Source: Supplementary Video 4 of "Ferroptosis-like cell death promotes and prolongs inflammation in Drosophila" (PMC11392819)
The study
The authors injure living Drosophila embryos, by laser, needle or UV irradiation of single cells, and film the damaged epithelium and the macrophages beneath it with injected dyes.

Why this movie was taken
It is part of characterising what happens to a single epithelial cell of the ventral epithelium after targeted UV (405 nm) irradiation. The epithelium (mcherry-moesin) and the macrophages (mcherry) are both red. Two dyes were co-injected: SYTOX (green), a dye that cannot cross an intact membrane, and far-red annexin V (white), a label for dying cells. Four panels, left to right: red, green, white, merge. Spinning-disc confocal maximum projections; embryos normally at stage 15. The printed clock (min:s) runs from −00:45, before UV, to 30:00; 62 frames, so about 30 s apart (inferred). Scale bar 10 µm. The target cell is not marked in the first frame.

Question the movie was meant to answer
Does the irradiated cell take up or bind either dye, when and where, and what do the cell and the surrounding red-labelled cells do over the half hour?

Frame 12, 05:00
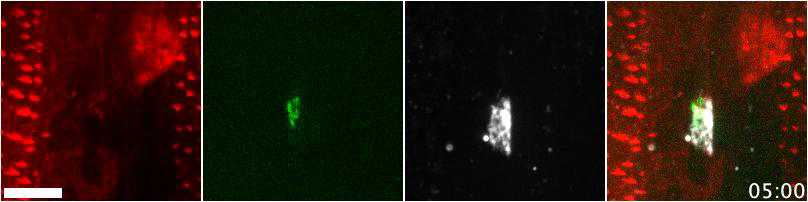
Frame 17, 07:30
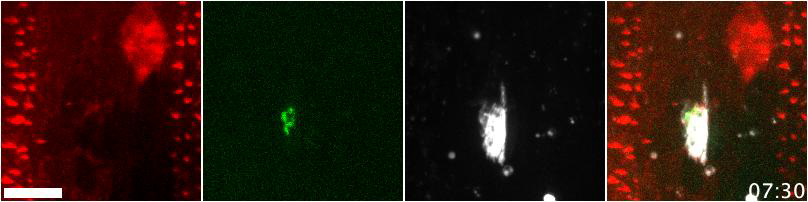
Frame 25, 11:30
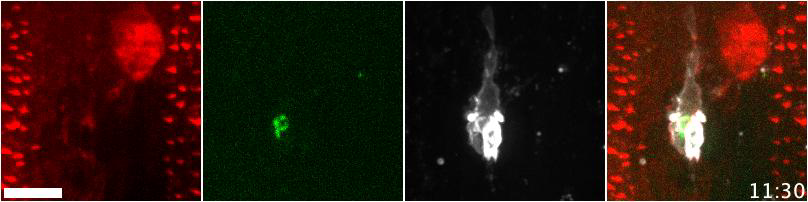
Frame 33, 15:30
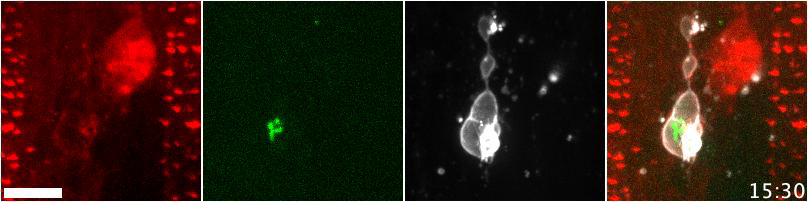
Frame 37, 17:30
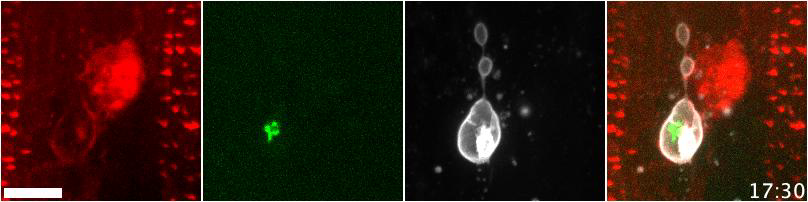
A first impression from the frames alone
A cell-wide, faint annexin V sheath appears at nearly full length within about 1.5 min, then narrows into a string of pearls. Seen: a short strand (07:30-08:00) is replaced by a faint sheath, about as wide as the cell at its base and well over 10 µm long, by 09:00-09:30. It does not visibly grow from its tip. It then pinches into a large sac and two beads on thin necks by 15:30. Established: tense membrane tubes can pearl, especially once freed from cortex. Inference: three origins fit. The dead cell's membrane was jetted or dragged out, a pre-existing thin process or intercellular cleft became labelled, or membrane of the next cell in the column was recruited. Appearance at near-full length with gradual brightening is not simple bleb growth, and the notes leave the origin open.

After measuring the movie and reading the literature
Dying skin cell's faint extension turns into beads
In one fly embryo skin cell killed with light, a faint membrane extension about 17 micrometres long becomes visible about eight to nine minutes later and, over the next quarter of an hour, rounds up into two beads on threads beside the swollen corpse.

One ventral epidermal cell is killed with UV. Annexin V covers its visible patch from about two minutes, and SYTOX marks one nucleus at its end. What is the faint extension that appears later beyond that end?

Its origin cannot be settled here: the needed tests (a marker of the membrane before labelling, a clonal label, z-stacks, faster frames) are not in the files. What can be measured is one event. From about 08:30 a dim outline is measurable along the cell's long axis, reaching about 17 µm by 09:30. From frame 21 to 26 the signal doubles while the detected tip stays put and the profile stays similar. Half-rise differs by about 0.6 min from base to tip, close to the sampling limit. The far segment then goes from 5.0x2.3 to 3.4x3.2 µm, the middle one from 5.0x3.4 to 3.6x3.4 µm, and the nearest is absorbed into the balloon. The structure is cell-wide only at its base, and one constriction is there from the first clear image.

Several measurements weaken 'labelled in place'. A weak trace near the cell precedes the far signal by about two to three minutes; the detected tip jumps between frames 19 and 21 and then sits near the image edge; and the far/near ratio rises from about 0.2 to 0.58. So growth before about 09:30 is open, and only later tip growth is contradicted.

My best reading, at about even odds, is a thin basal or lateral extension of the dying cell. Dye comes from the apical side, so basal membrane should label late. No second SYTOX nucleus appears. The main rival is an early bleb: a macrophage-free cell in Fig. 4a has sacs at both ends. A neighbour's membrane is not excluded. Macrophage pulling is unlikely.

Each of two other UV-killed cells has a single bead at one end, on or near a thread, so beads occur in 3 of 3 cells, but the long sheath and two-bead string in only 1 of 3.

The paper prints this event's two beads in Extended Data Fig. 3b without comment in the caption as returned, and describes swelling and a tether. The nearest known result is beaded protrusions of apoptotic monocytes (PMC4490561), which extend actively and were absent from the epithelial lines tested. What remains is a modest new case of a known kind; cause and mechanism are untested.

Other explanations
(1) A bleb or membrane jet from the swelling cell, extended before about 09:30 while faint: about 28%. For: the near part is detected before the far part; a macrophage-free cell shows a faint sac beyond the bright patch at 5 min and sacs at both ends at 10 min (Fig. 4a). Against: a constriction and narrow far part from the first clear image; no detected advance after frame 21. (2) Membrane of the next cell in the column, or a cleft between cells: about 13%. For: same column and direction; bleaching spills beyond the target. Against: no second SYTOX nucleus, continuity with the corpse, closed hollow beads; a neighbour exposing PS without taking up SYTOX is not excluded. (3) Tip growth continuing after frame 21: under 5%; a check, with the edge caveat. (4) Pulled by the macrophage: under 5%; its body lies to the side when the sheath appears. (5) Another thin structure such as a neurite: a few percent, untested.

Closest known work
PMC4490561 (opened, passages): apoptotic monocytes in culture form beads-on-a-string protrusions with annexin V-positive vesicles of about 1-4 µm lacking nuclear contents. Same: beads on a string, PS label, no DNA signal, similar size. Differs: apoptosis; protrusions extend rapidly after blebbing; not found in the squamous or cervical epithelial lines tested during apoptosis. PMC11392819 (source, opened, passages): prints the two beads of this event; describes swelling and a tether. What is left as new: the time course of the sheath, and its conversion to two beads, in 1 necrotic epithelial cell in a living embryo, plus single beads in 2 others. Abstracts only: PMC7018976 (theory of beaded membrane nanotubes), PMC5123018 (pearling in bacterial L-forms), PMC12500960 (PS exposure and membrane perforation in ferroptosis), PMC10657445 (NINJ1 and swelling in necrosis).

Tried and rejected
Denticle drift correction jumped inconsistently and was not used; raw coordinates were used for frames 21-26, where it suggested about 2 px or less. Sheath area and volume were too noisy to test membrane conservation. The 10% and 25% onset times for the neck and middle block in a check were unusable. The first bead segmentation merged beads with the sac and was replaced by a tracked box. Bead spacing against tube radius was not pursued: two beads from an uneven tube cannot discriminate. Red channel could not show the extension before labelling.

